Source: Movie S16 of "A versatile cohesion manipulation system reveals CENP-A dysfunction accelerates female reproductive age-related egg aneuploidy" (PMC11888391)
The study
The authors made knock-in mice whose meiotic cohesin subunit REC8 carries an FKBP12(F36V)-mClover3 tag, so that the small molecule dTAG-13 can target it for degradation. They combine this with other perturbations to study chromosomes in eggs from young females.

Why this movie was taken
It is the combined-treatment condition of a four-condition experiment (DMSO or dTAG-13, with control IgG or CENP-A antibody). A live metaphase II-arrested egg from a REC8-FKBP12(F36V)-mClover3 mouse, expressing TRIM21, was incubated in dTAG-13 and then injected with an antibody against the centromeric histone CENP-A, intended to make TRIM21 direct CENP-A for degradation (TRIM-Away). Incubation before injection is given as 1.5 h in the methods but 3 h in the text. Grey is H2B-mScarlet, marking chromatids; nothing else is shown. Single panel, confocal, one frame every 6 min, printed clock 0 to 240 min; 0 is the start of imaging, not of treatment. Scale bar 10 µm.

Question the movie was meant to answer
How are the chromatids arranged in an egg given both treatments, and does their arrangement change over time?

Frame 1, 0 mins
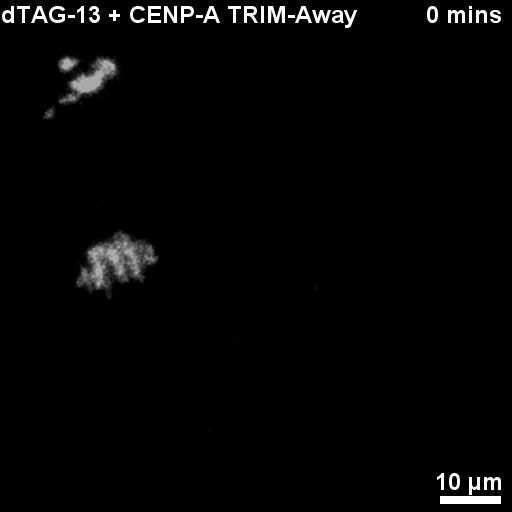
The egg is arrested in metaphase II, when each chromosome normally consists of two sister chromatids joined mainly at the pericentromere by REC8 cohesin. Spindle microtubules pull sister kinetochores, built on CENP-A chromatin, toward opposite poles. Cohesion resists that pull, and the balance holds chromosomes at the spindle equator until fertilization triggers separase to cleave REC8. Here dTAG-13 is meant to remove REC8 without fertilization, while TRIM21 and the antibody target CENP-A. The combination asks whether chromatids deprived of their linkage still disperse when the base of the kinetochore is also attacked, or whether something else keeps them together.

At the start of imaging, the egg's chromatids are still gathered in one group, a broad, ragged band about 13 µm long, with individual arms projecting from its edges. None lies clearly apart, so the chromatids have not scattered despite the earlier dTAG-13 exposure. H2B cannot show whether sisters remain joined or merely lie side by side, and neither REC8 nor CENP-A loss is visible here. The band is probably a somewhat loose or tilted metaphase plate, though the spindle is unlabelled. The brighter, clumped and fragmented chromatin roughly 30 µm away is probably the first polar body's, discarded at meiosis I.

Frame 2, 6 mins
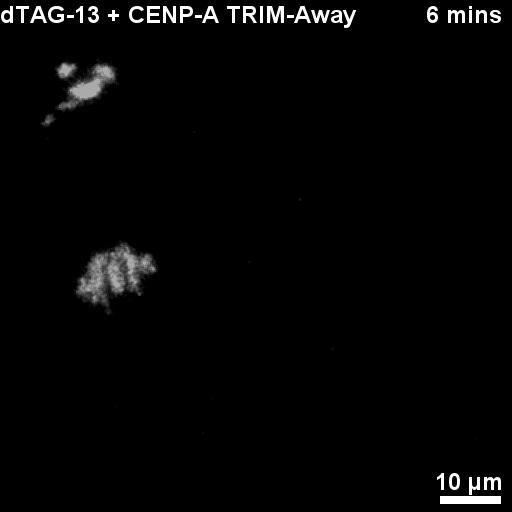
The egg's chromatids hold together as one group over these 6 minutes, with no sister sets moving apart and no single chromatid leaving. The band keeps its length of about 13 µm and nearly the same depth, and the same arm still trails from its edge. Anaphase-like separation would probably have widened the group noticeably in this time, so any poleward pull on the chromatids is either weak or still resisted. That fits impaired kinetochores, but equally fits residual cohesion, and one interval cannot separate the two.

Within the band, the elongated chromatin bodies show slightly clearer gaps between them. This is probably small jostling or tilting of chromosomes rather than sisters parting. The group shifts about 2 µm and the presumed polar body chromatin moves about 1 µm the same way, so most of this is probably the egg drifting or rolling, perhaps with slight spindle movement, rather than chromatids travelling along the spindle.

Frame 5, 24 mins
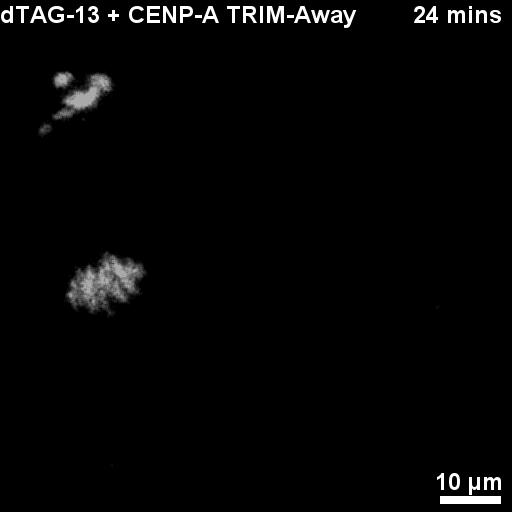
The egg's chromatids are shuffling within their group but not dispersing, so whatever holds them together still withstands any poleward pull 24 minutes into imaging. The band remains about 13 µm long with a similar depth, and no chromatid escapes. Its interior does change: the elongated bodies and gaps still visible at 12 minutes give way by 18 minutes to a finer, mottled texture, and the trailing arm shortens to a faint stub. Chromosomes have probably turned or slid past one another, or the plate has tilted. Sisters loosening locally could look similar, but H2B does not resolve sister pairs.

In other work on metaphase II eggs, degrading REC8 fully scatters sisters widely, while degrading it partly leaves most single chromatids near the spindle equator, with kinetochores not targeted (PMC9858517). Continued clustering here therefore fits incomplete REC8 loss as well as weakened kinetochore pulling. The group and the presumed polar body chromatin each move about 2 µm in broadly the same direction, again mostly whole-egg drift or rotation.

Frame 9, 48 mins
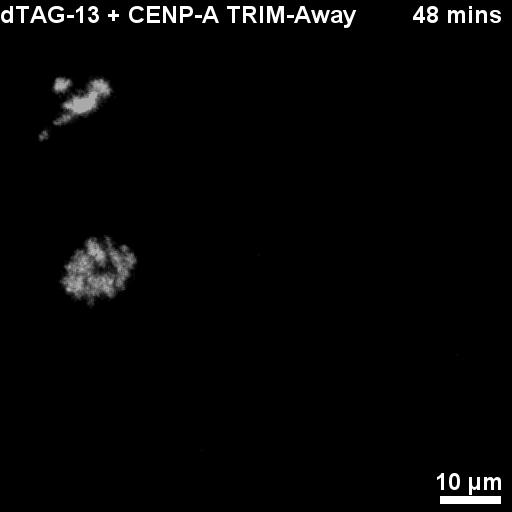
The egg's chromatids remain one cohort, now arranged as a ring, probably because the spindle has turned so that a still-organised metaphase plate is seen closer to end-on. Spindle microtubules running through the middle of such a plate would leave its centre poor in chromatin. Here the ragged band persists at 30 minutes, rounds up by 42 and shows a chromatin-poor centre by 48, about 13 by 9.5 µm across. This supports the earlier suggestion of a tilted plate. Alternatively, the chromatids themselves may have moved outward from the centre.

A ring would imply that some spindle organisation persists despite the intended CENP-A loss. In other work, mouse meiosis II spindles become bipolar even without the kinetochore protein NDC80 (PMC7253481), so an organised spindle would not show that kinetochores are intact. If the view is now along the spindle axis, small poleward separations would be harder to see.

The group moves about 2.5 µm toward the presumed polar body, which shifts only about 1 µm the opposite way. Simple whole-egg drift no longer suffices; spindle movement or three-dimensional egg rotation is likelier.

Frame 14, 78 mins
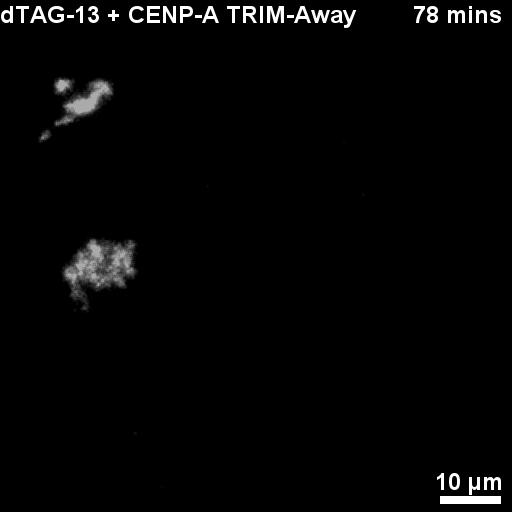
The egg's chromatids are reorganising from the ring back into a narrower cohort, while a small amount of chromatin strays to its edge without detaching. The open centre persists to 60 minutes and then fills in. By 78 minutes the main mass is about 12 µm long and 8 µm deep, down from about 9.5. The presumed polar body barely moves, so the spindle has probably turned within the egg, bringing the plate back to a more oblique view. True closing of the ring is also possible.

From 66 minutes a projection grows on the side away from the polar body, reaching roughly 4 µm as a faint strand. It is probably a chromosome arm, or one or a few chromatids slipping from the plate. Another, on the opposite side, is prominent at 66 and 72 minutes but largely drawn in by 78. Neither becomes a separating chromatid set, so coordinated poleward segregation remains absent even as this more side-on view should make it easier to detect. The companion egg given dTAG-13 with control IgG also keeps a compact plate over this period, with one small piece straying, so holding together does not require CENP-A loss and residual cohesion is enough to explain it.

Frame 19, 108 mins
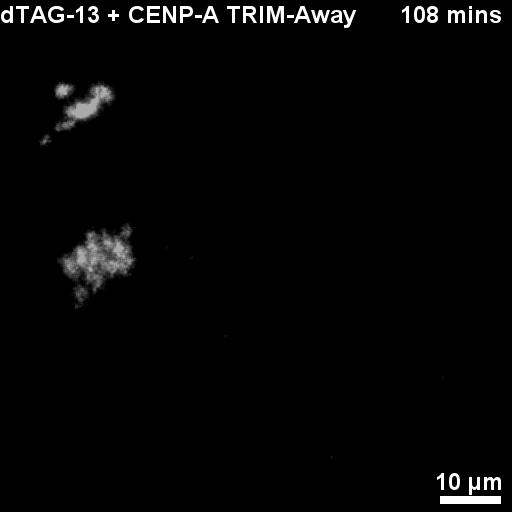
The egg's chromatids still stay together as one cohort at 108 minutes, but its edge is loosening. The stray chromatin on the side away from the polar body shortens at 84 minutes and by 96 minutes is a compact clump about 2 µm across. It is only loosely held: a gap of less than 1 µm opens at 96, closes at 102 and reopens at 108 minutes. A second, smaller projection becomes distinct on the polar-body side from about 96 minutes and is still there at 108. These are probably chromosome arms or individual chromatids displaced by kinetochore pulling or by microtubule forces on arms.

The core remains about 12 µm long, with gaps opening and closing inside it, and never divides into two sets. Local loosening without collective segregation fits partial loss of cohesion, with or without weakened kinetochores. The group backs away from the polar body by about 1.5 µm, then returns 2 µm past its starting position while the polar body barely moves, suggesting spindle wandering or rotation rather than poleward travel.

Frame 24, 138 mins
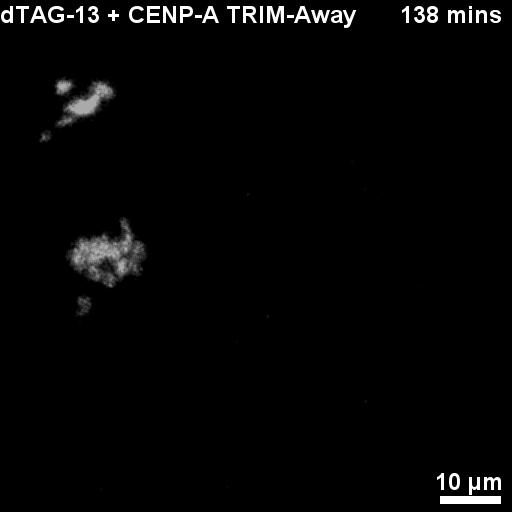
The egg has probably let a small piece of chromatin slip from the plate while the rest of the chromatids stay together. The clump on the side away from the polar body is less than 1 µm from the group at 114 minutes, touches it again at 120, has a clear 2 µm gap by 126, and lies about 3 µm from its edge by 138. Its roughly 2 by 3.5 µm size suits one or a few chromatids, perhaps a whole chromosome, though an out-of-focus link remains possible. It gains only about 2 µm on the group in 30 minutes, much slower than typical anaphase movement, so weak or intermittent kinetochore pulling or a push on its arms is likelier than coordinated segregation.

The main cohort rounds up around 126 to 132 minutes, then shows a small chromatin-poor gap, probably from renewed plate tilting or chromosome rearrangement. The polar-body-side projection disappears by 120 minutes; a roughly 3 µm arm-like projection appears there at 138. Loss of one piece from an otherwise intact plate is modest: the dTAG-13 plus control IgG egg also sheds a single piece, repeatedly and reversibly. It fits partial cohesion loss and does not by itself reveal weakened kinetochores.

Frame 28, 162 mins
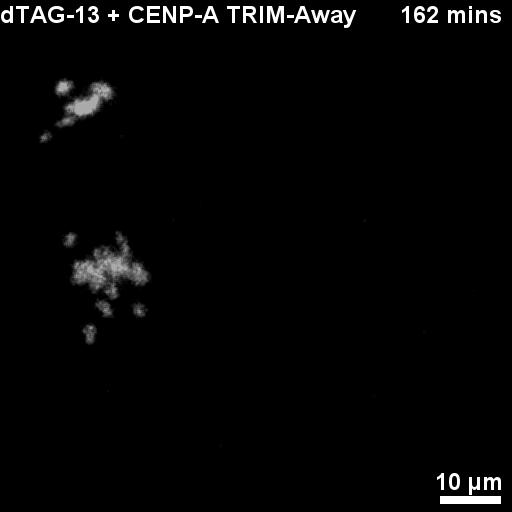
The egg's chromatid group is now coming apart piecemeal, shedding small pieces toward both sides while most chromatin stays clustered. Two pieces still touching or almost touching the group at 150 minutes, one facing the polar body and one facing away, are clearly separate by 156, and another on the far side is just clear by 162. With the earlier clump, that makes four pieces, mostly about 2 µm across. Each holds at most about 3 to 5% of the egg's H2B signal; one of 40 chromatids would hold about 2.5% and a whole chromosome 5%. The earlier clump moves about 2 µm farther from the group's centre, so it has very probably detached.

Loss to both sides fits freed sisters being drawn individually toward opposite poles by kinetochore pulling. Whole chromosomes slipping from a poorly attached plate could look the same, because H2B cannot reveal sister pairing. Escape is becoming more frequent, and at this time the eggs given dTAG-13 with control IgG, or CENP-A antibody without dTAG-13, have no detached piece. Attacking CENP-A as well is therefore not visibly protecting this egg from chromatid loss. Still, the core remains nearly 13 µm long and does not split into two sets, so many chromatids probably remain cohered or feel little effective pull.

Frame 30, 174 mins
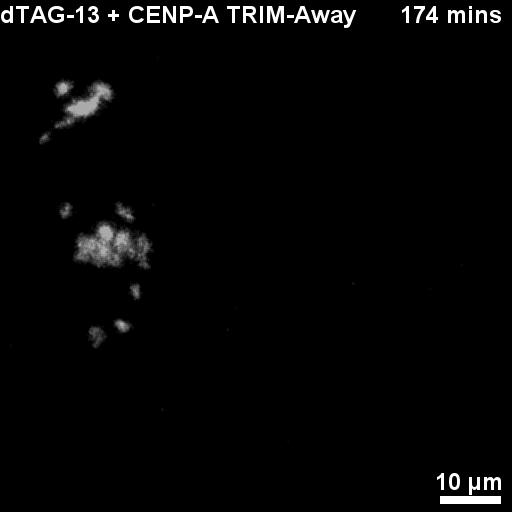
The egg keeps losing chromatids piecemeal. A projection facing the polar body, still attached at 168 minutes, has a clear gap by 174, leaving five pieces, two on that side and three on the other. Escapers behave individually. One far-side piece moves nearly 4 µm outward in the first 6 minutes then almost stops, while its neighbour keeps roughly the same distance from the core. The two outermost now lie about 13 to 15 µm from the core's centre, probably near a spindle pole. Their uneven movement suggests some pieces retain a poleward pull, perhaps through incomplete CENP-A loss, though pushing on arms is possible.

The core shifts about 3.5 µm toward the nearly stationary polar body, while the outermost far-side clump barely moves. Much of its growing distance therefore comes from the core's displacement, not its own travel. A small far-side bulge rejoins the core, which remains about 13 µm long and undivided, so most chromatids still resist, or lack, effective pulling.

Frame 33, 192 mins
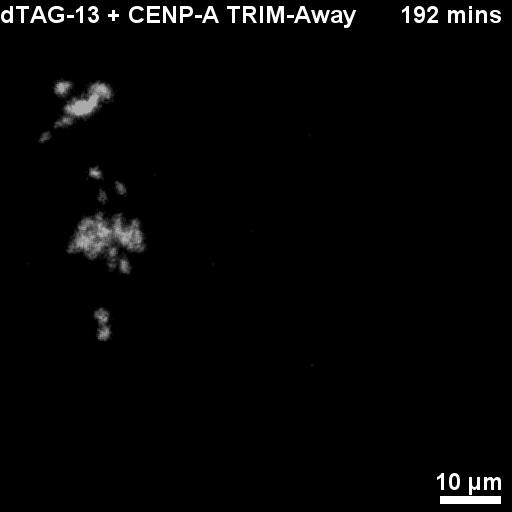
The egg's escaped chromatids are converging toward the spindle axis on both sides of the plate, which strengthens the case that at least some are being drawn poleward. The leading piece facing the polar body moves nearly 8 µm in 18 minutes, inward and away from the plate. On the far side, the two outermost pieces, once about 4.5 µm apart, touch by 186 minutes and line up along the axis by 192. Convergence on two poles is probable, though spindle rotation could also align them in projection.

The other polar-body-side piece becomes two-lobed and then two separate bodies by 192. As one body it held roughly 4 to 5% of the H2B signal, near a whole chromosome's share, and the two bodies hold about 2.5 and 1.5%, nearer single chromatids. Sisters parting after a chromosome left the plate is thus a good candidate, though two overlapping chromatids remain possible.

Escape is not one-way: the inner far-side piece comes back to the plate's edge. In other work such returns are common in REC8-depleted eggs whose kinetochores were not targeted (PMC9858517), so they need not reflect a weakened hold on microtubules. A cleft through the core at 186 runs roughly parallel to the presumed axis and largely closes, so it is not collective segregation. Most chromatin remains in the roughly 13 µm plate.

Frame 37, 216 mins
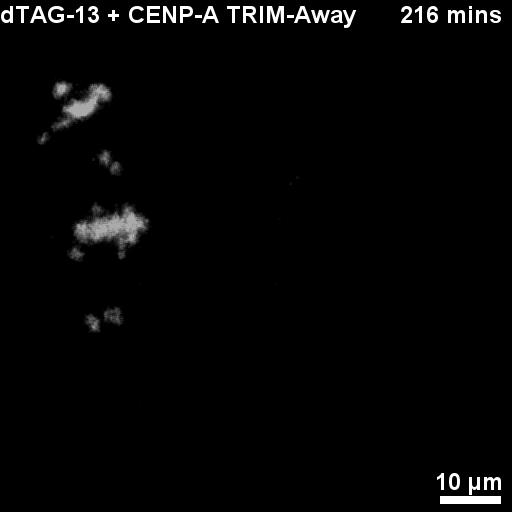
The egg's chromatids are sorting into a slightly tighter plate and a few stragglers parked probably near the spindle poles. The plate stays about 12 µm long while its depth falls from roughly 7 to 6 µm, through compaction or a more edge-on view. The outer pieces, two on each side, change their distance by only about 1 to 1.5 µm and lie roughly 10 to 11.5 µm away on the polar-body side and 14 to 16 µm on the far side. Stalling after earlier outward travel fits arrival at poles. The far pair's axial alignment at 192 minutes was transient; they now lie side by side.

Exchange at the plate continues: the inner polar-body-side piece returns to its edge, most far-side protrusions draw in, and a new far-side piece emerges at one end by 210 minutes, with a narrow gap by 216. Return to the equator also happens in eggs that lose only REC8 and becomes rarer when F-actin is disrupted (PMC9858517), so actin-dependent correction is a candidate here. Microtubule pushing on chromosome arms, perhaps through chromokinesins, is another, and plate rotation could mimic some of this. Most chromatin still resists dispersal, and residual cohesion remains possible.

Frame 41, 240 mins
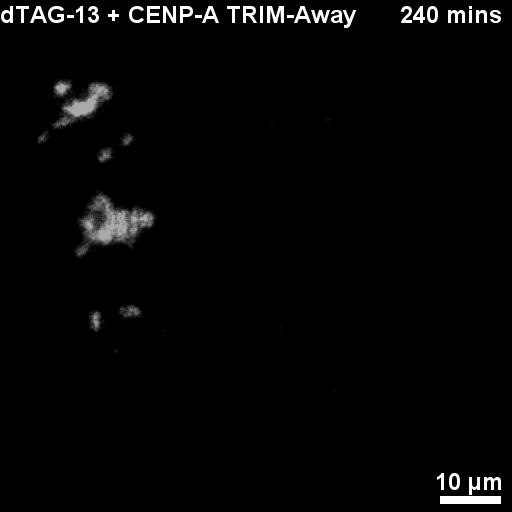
By the end of imaging the egg still keeps most chromatids in one cohort, with four outlying pieces, so dispersal remains partial after four hours. The tighter plate at 216 minutes was temporary: the cohort stays about 12 µm long, but a polar-body-side bulge grows and, by 240, arches around a chromatin-poor gap, deepening that end to about 8.5 µm. A partly tilted ring probably explains this, so the earlier narrowing probably reflected viewing angle more than compaction.

The plate also recaptures chromatin: the recent far-side piece stays separate until 234 minutes, then touches the edge. The polar-body-side pair overlaps at 222, then spreads to about 4.5 µm apart, one member lying nearly 14 µm from the plate centre. The far pair spreads sideways but gains little distance, as expected near a broad spindle pole.

Slow, partly reversible loss fits gradual or incomplete loss of cohesion. The egg given dTAG-13 with control IgG keeps a compact plate for the same four hours and never has more than one piece detached at a time, and the egg given CENP-A antibody without dTAG-13 stays almost intact. Dispersal here is thus greater than with either treatment alone, the opposite of what would be expected if CENP-A loss mainly removed the pull that scatters chromatids. With one egg per condition, unequal REC8 loss could also explain the difference.

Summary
In a metaphase II egg, REC8 cohesin holds sister chromatids together against the pull of spindle microtubules on kinetochores built on CENP-A chromatin. Here both were targeted, though the loss of neither is visible.

The egg kept its chromatids in one plate-like cohort, about 12 to 13 µm long, for roughly two hours. The cohort looked like a ragged band at 0 minutes and a ring at 48, probably a metaphase plate turning to be seen more end-on. From 66 minutes chromatin strayed to its edge; one clump lost and regained contact from 96 minutes and was lastingly separate by 126. Between 150 and 174 minutes the egg shed more pieces toward both sides, bringing the total to five. Some travelled outward and stalled, probably near spindle poles, while others returned to the plate. At 240 minutes most chromatin remained clustered, with four outlying pieces. The cohort never divided into two sets. Gradual or incomplete cohesion loss is enough to explain this, and weakened kinetochores are not shown.

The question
This egg keeps most chromatids in a plate-like cohort, and the arrangement does change, through late, partial and partly reversible scattering. The movie answers the descriptive question clearly for one egg: the cohort is intact at 0 and 48 minutes, one piece is separate at 138, five are at 174, and four outliers remain at 240.

The companion eggs change the reading. With dTAG-13 and control IgG, at most one small piece is detached at a time and none at 240 minutes; with CENP-A antibody and no dTAG-13, the plate stays almost intact. The combined treatment therefore scatters chromatids more than either alone here, so this set gives no sign that targeting CENP-A limits dispersal. Losing CENP-A may weaken what is left of the sister linkage: in human cells the inner kinetochore itself supports centromeric cohesin (PMC11182772), though that involves a different cohesin subunit. Another egg given only dTAG-13, in a separate experiment, scatters up to six pieces, so eggs vary, perhaps in how much REC8 is lost. One egg per condition cannot settle the cause, and H2B shows neither sister linkage nor protein loss.

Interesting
1. Escaped chromatin can rejoin the plate (about 192, 216 and 240 minutes). After partial REC8 degradation with kinetochores untargeted, about 62% of misaligned chromatids realigned, and only about 31% after F-actin disruption (PMC9858517), so return needs no CENP-A loss. Actin-dependent correction is one candidate and chromokinesins pushing on arms another. Contact is fairly certain in projection, the mechanism speculative. Disrupting F-actin or inhibiting the chromokinesin Kid while imaging microtubules and centromeres in 3D would test both.

2. Escape begins late, then clusters between 150 and 174 minutes. The last cohesin may be lost slowly, CENP-A may take time to deplete, or the spindle may weaken with time or imaging. The timing is clear for this egg, the cause unknown. Tracking REC8-mClover3 and CENP-A alongside chromatids, plus chromosome spreads at set times, would separate these.

3. The plate nears the polar body chromatin, from about 30 to 20 µm, mostly while the latter barely moves, ending nearer the outliers on that side. The spindle may be migrating, or the plate may be off-centre between unequal forces. The approach is moderately certain, given possible rotation. Labelling tubulin, spindle poles and cortex would distinguish these.

